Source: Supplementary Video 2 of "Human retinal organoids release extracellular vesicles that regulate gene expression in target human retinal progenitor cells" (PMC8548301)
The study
The authors grow 3D retinal organoids from human induced pluripotent stem cells, isolate the extracellular vesicles (EVs) they release into the medium, profile the small RNAs in them, and test what the EVs do when added to cultured human retinal progenitor cells (hRPCs).

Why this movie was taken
It is part of the live imaging of organoid EVs added to unlabelled hRPCs. EVs were double-labelled before addition: PKH26 (red) marks the lipid membrane and SYTO RNASelect (green) marks RNA. Blue is the hRPC nucleus (DAPI in the matching figure; the movie itself carries no dye label). Four panels: red top left, green top right, blue bottom left, overlay bottom right. Widefield fluorescence, 40X objective, 37 °C. Scale bar 10 µm. No clock is printed; the methods mention images at 15 min intervals, but the frame interval and the time after EV addition are not stated for this movie.

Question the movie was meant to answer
Where are the EV membrane and RNA signals relative to the cell and its nucleus, and how, if at all, do their positions change over time?

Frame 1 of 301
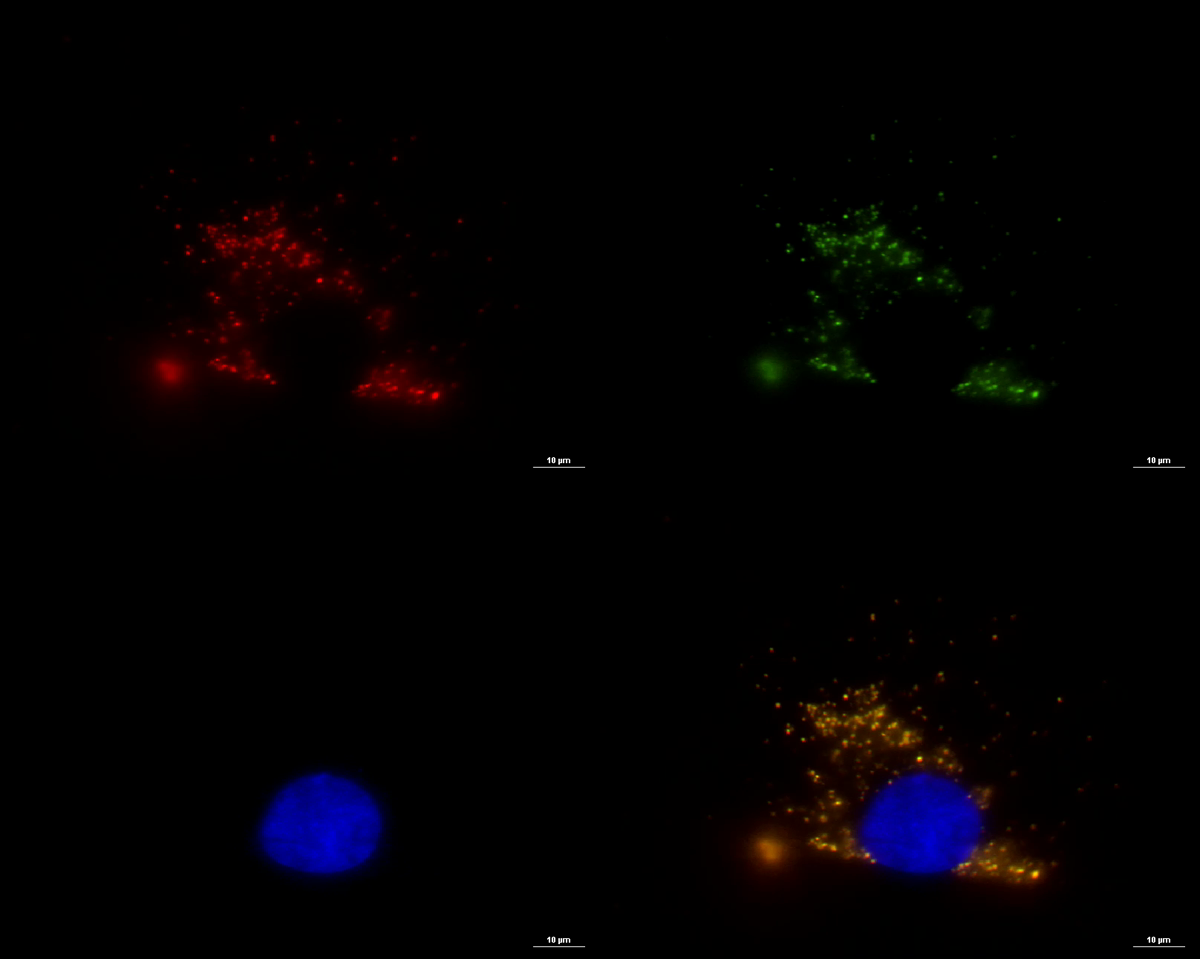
A single human retinal progenitor cell has been given vesicles shed by retinal organoids, and it appears to have already collected many of them. EVs are lipid-bound parcels carrying small RNAs. In other cells, most are taken up by endocytosis, and motors carry the resulting endosomes along microtubules toward the nucleus, where late endosomes and lysosomes gather. RNA can act on the recipient only if some escapes into the cytosol. The experiment asks whether membrane (PKH26) and RNA (SYTO RNASelect) travel together, separate, or reach the nucleus.

At this moment the two labels share nearly all their puncta, so most cargo still seems to be packaged with its membrane. The puncta crowd into a large cluster on one side of the nucleus and smaller groups along its flanks, while sparse ones lie farther out, a pattern that fits endosomes concentrated near the nucleus. The nucleus is smooth and rounded, as in interphase, and its area is almost free of both labels, giving no sign of nuclear RNA delivery.

The plasma membrane is unlabelled and widefield mixes depths, so some outlying puncta may sit on the surface. The diffuse body beside the cell is probably an out-of-focus vesicle or dye aggregate.

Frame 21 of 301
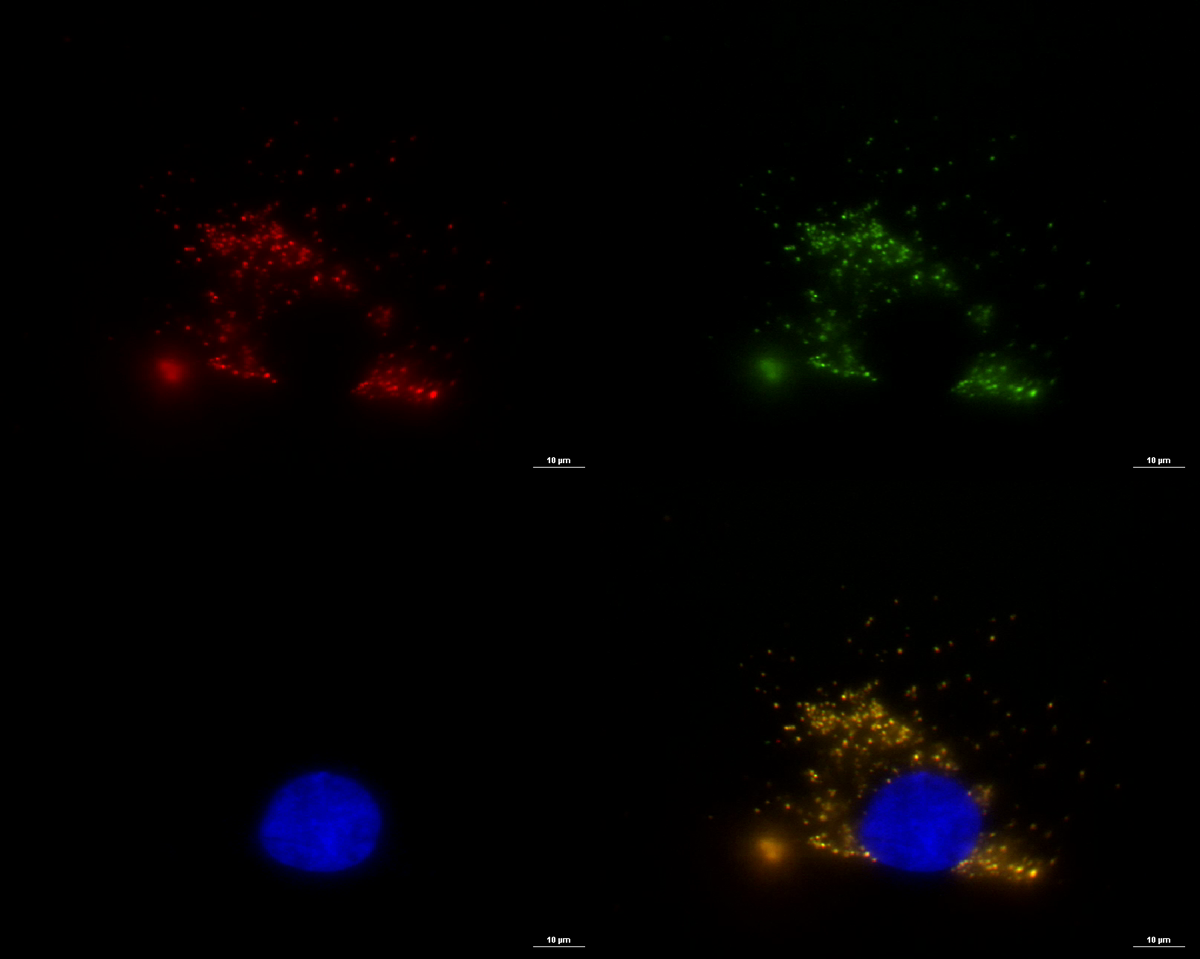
The progenitor cell is shuffling its vesicle-loaded compartments locally while the overall layout holds. The large cluster beside the nucleus and the groups along its flanks keep their places, but puncta within them rearrange. Some sparse outer ones shift by a micrometre or two: one well away from the nucleus moves about 2 µm inward, with PKH26 and SYTO RNASelect at the same new position. That shared movement supports membrane and RNA riding in one compartment. A dim PKH26-only spot and a dim RNA-only spot about 2 µm apart, at the outer edge of the large cluster, are the exception: one compartment moving between exposures, two different ones, or real separation would all look like this. Short displacements around a stable cluster fit endosomes making brief motor-driven runs or being jostled. Each acquired image is held for ten frames and its real interval is unknown, so I cannot tell which.

The RNA label gains a faint haze around the clusters and more dim outer puncta become visible. RNA leaking into the cytosol could look like this, but the halo around the diffuse body beside the cell rises by a similar amount, while PKH26 keeps its brightness and sharpness. A raised background in the RNA channel alone is therefore likelier than leakage or a focus change. The nuclear area shows no accumulation of either label.

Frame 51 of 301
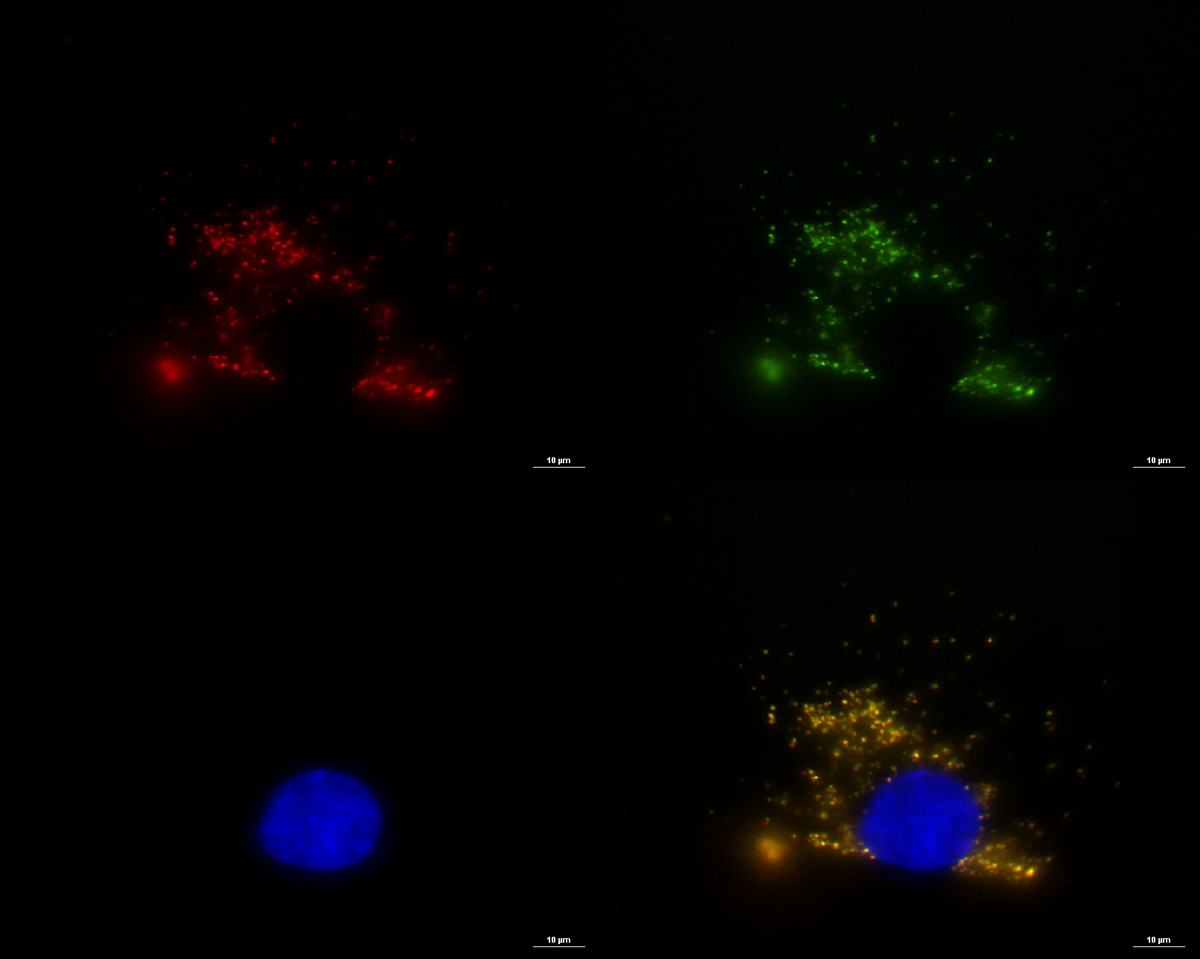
The progenitor cell keeps moving vesicle-loaded compartments in both directions, without a net advance on the nucleus. At the outer edge of the large cluster, a small bright group moves outward by about 4 µm over two successive images, then stays as a small stack. A run followed by a stop fits endosomes carried outward, probably by kinesin on microtubules, and then pausing, although puncta this crowded could be mistaken for one another. Along the nuclear flank opposite the diffuse body, a few puncta now trail from the small group toward the lower cluster.

PKH26 and SYTO RNASelect sit side by side in the moving puncta in the first new image, then overlap again once these settle. If the channels were captured one after the other, motion alone would cause this, so it is not evidence of RNA leaving its membrane. The RNA-channel rise reaches cell-free areas too and PKH26 does not share it, again arguing against cytosolic leakage. The nuclear area rises only as much as the background.

The nucleus has also edged about half a micrometre toward the large cluster, while isolated spots away from the cell stay fixed, so the cell itself is shifting slightly.

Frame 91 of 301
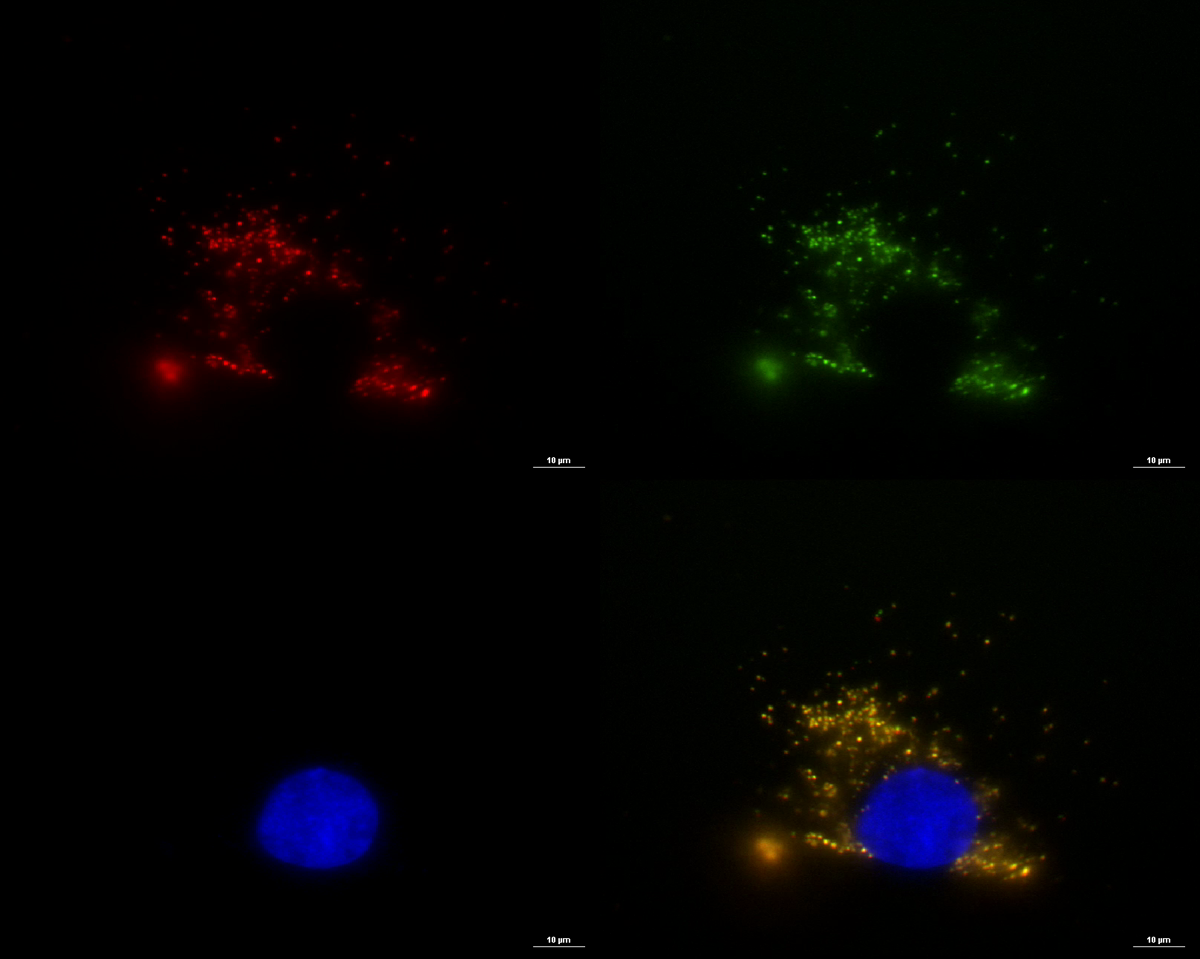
The progenitor cell still holds most of its vesicle cargo beside the nucleus while a few outlying compartments make longer moves. Beyond the large cluster, on its side away from the nucleus, a loose row of puncta breaks up early in the interval. One punctum appears to end roughly 4 µm farther out, again without net inward transport.

The most informative event is a pair of PKH26-only and SYTO RNASelect-only spots about 2 µm apart, some 7 µm off the nucleus near the inner end of the large cluster. It is seen in a single image and gone in the next. Smaller splits of a little over 1 µm now appear in far outer puncta. RNA parting from its membrane is possible, but single compartments moving between sequential exposures are likelier: the splits are isolated and the first is transient, while the slow, crowded puncta stay overlapped. If so, they mark fast, probably microtubule-based runs.

The nucleus, large cluster and outer tip of the lower cluster all shift by about half a micrometre to one micrometre toward the side where the diffuse body lies. Two isolated double-labelled spots away from these clusters do not move at all, so this is the cell creeping, not stage drift. The nuclear area gains neither label.

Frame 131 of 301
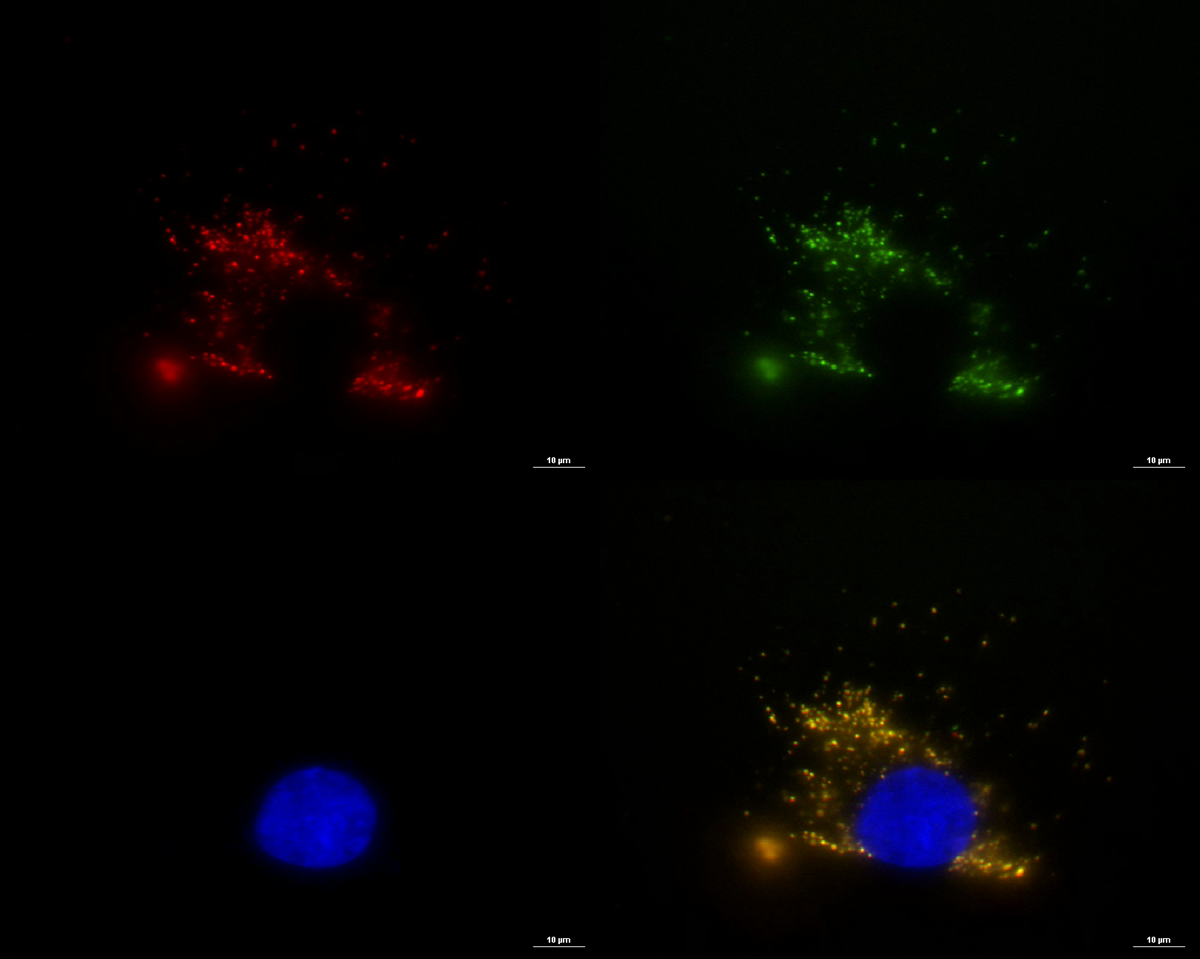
The progenitor cell keeps moving individual compartments at its periphery while the perinuclear store stays put, and the channel splits look increasingly like motion. The far outer split noted earlier is gone by mid-interval, leaving overlapped PKH26 and SYTO RNASelect puncta nearby. A new PKH26/RNA pair about 1 µm apart then appears between the large cluster and the outlying puncta across the nucleus, and disappears. Another now sits about 7 µm off the nucleus, near the inner end of the large cluster. Lasting RNA release should leave separated signals accumulating; these come and go in different places, as expected of compartments caught mid-run between sequential exposures.

Beyond the nucleus on the side opposite the diffuse body, a short string of double-labelled puncta forms late in the interval. On the flank nearest the diffuse body, a single punctum steps outward by about 2 µm over several images. That step fits outward, probably kinesin-driven, transport; the string could be transport or puncta entering focus.

The nucleus and the lower cluster's outer tip creep on in the same direction, the tip by about 1 µm and the nucleus by half that, so the lower cluster is drawing in. The nuclear area gains neither EV label, so there is still no sign of nuclear RNA entry.

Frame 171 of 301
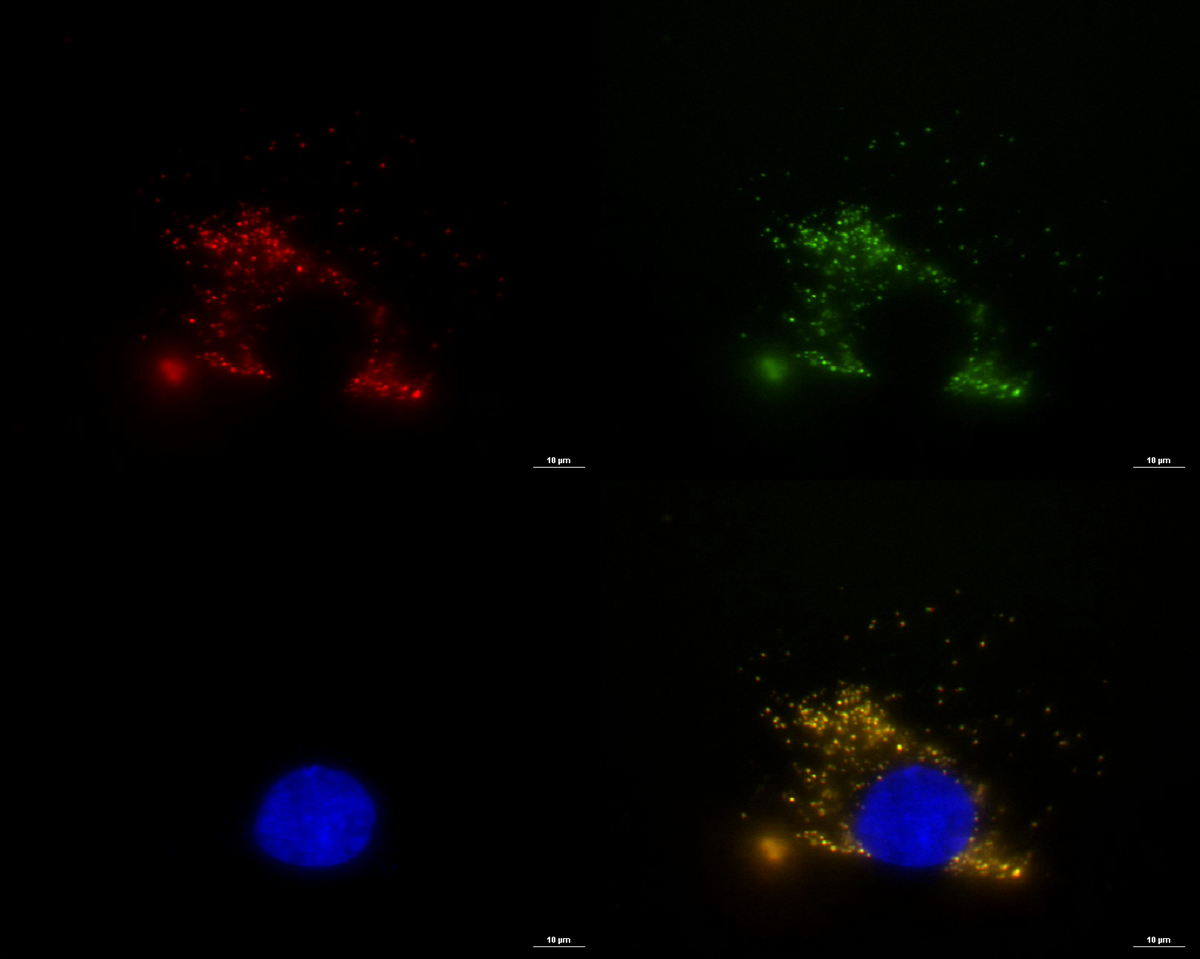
The progenitor cell keeps redistributing single compartments around a stable perinuclear store, and most PKH26 and SYTO RNASelect signals remain together. The split pair near the inner end of the large cluster closes early. Another, about 1 µm wide, appears in one image among the far outliers across the nucleus and leaves overlapped puncta nearby. By the end a bright split punctum sits among the far outliers beyond the large cluster, with fainter separated spots elsewhere. Splits thus resolve in one place and arise in another, which supports motion between exposures over RNA release, though two differently loaded compartments passing each other could look the same.

The brightest double-labelled punctum where the large cluster meets the nucleus holds its place in every image and brightens slightly, so it is a stable compartment rather than a new arrival. Small puncta now outline the nuclear edge between the flank group and the lower cluster, still outside the nucleus. Outliers across the nucleus spread into a new arrangement with no common direction.

The lower cluster's outer tip moves nearly 1 µm toward the almost stationary nucleus while the isolated spots stay fixed, as slight retraction of that end would do. The diffuse body also wavers by about half a micrometre, independently of them. The nuclear area still gains neither label.

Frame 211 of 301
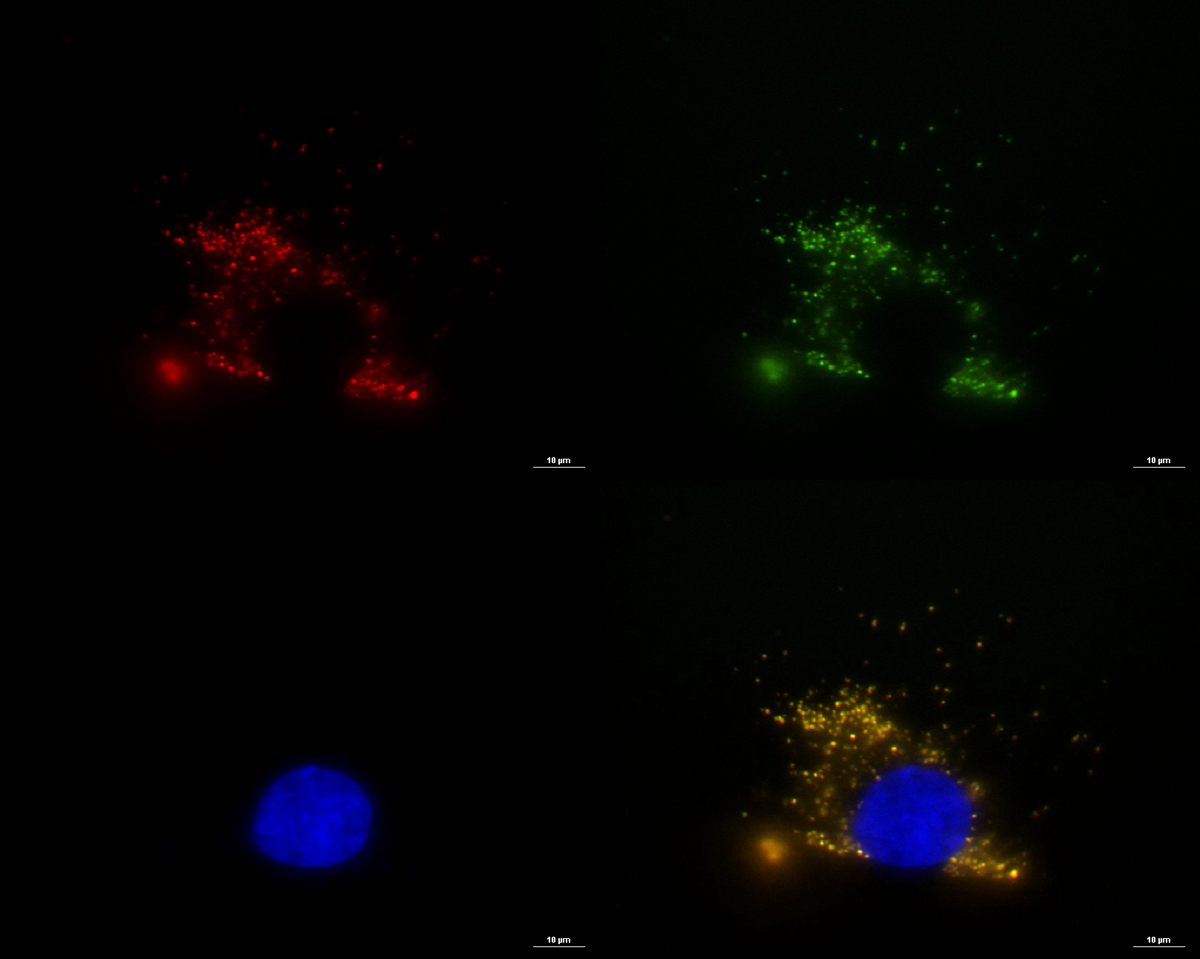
The progenitor cell keeps its main vesicle store in place while individual compartments continue to move in different directions. The bright split punctum among the far outliers resolves early, leaving an overlapped PKH26 and SYTO RNASelect punctum, another recovery that favours motion between exposures over RNA release.

Beyond the nucleus, on the side opposite the diffuse body, two double-labelled puncta that were about 3 µm apart appear to draw together early and remain a close pair. They may share a microtubule track or be docking, but no fusion is resolved. Nearby, another double-labelled punctum ends roughly 2 µm farther inward, and an outermost one inches about 1.5 µm inward through the interval. Inside the large cluster, one punctum already in place brightens over successive images, through fusion with neighbours or a rise into focus. Puncta arching over the nucleus thin out, leaving a gap beside the large cluster.

The nucleus and lower cluster shift about 0.5 µm toward a stationary diffuse body while isolated fixed spots do not move, which fits continued creeping of the cell body. The nuclear area still gains neither EV label.

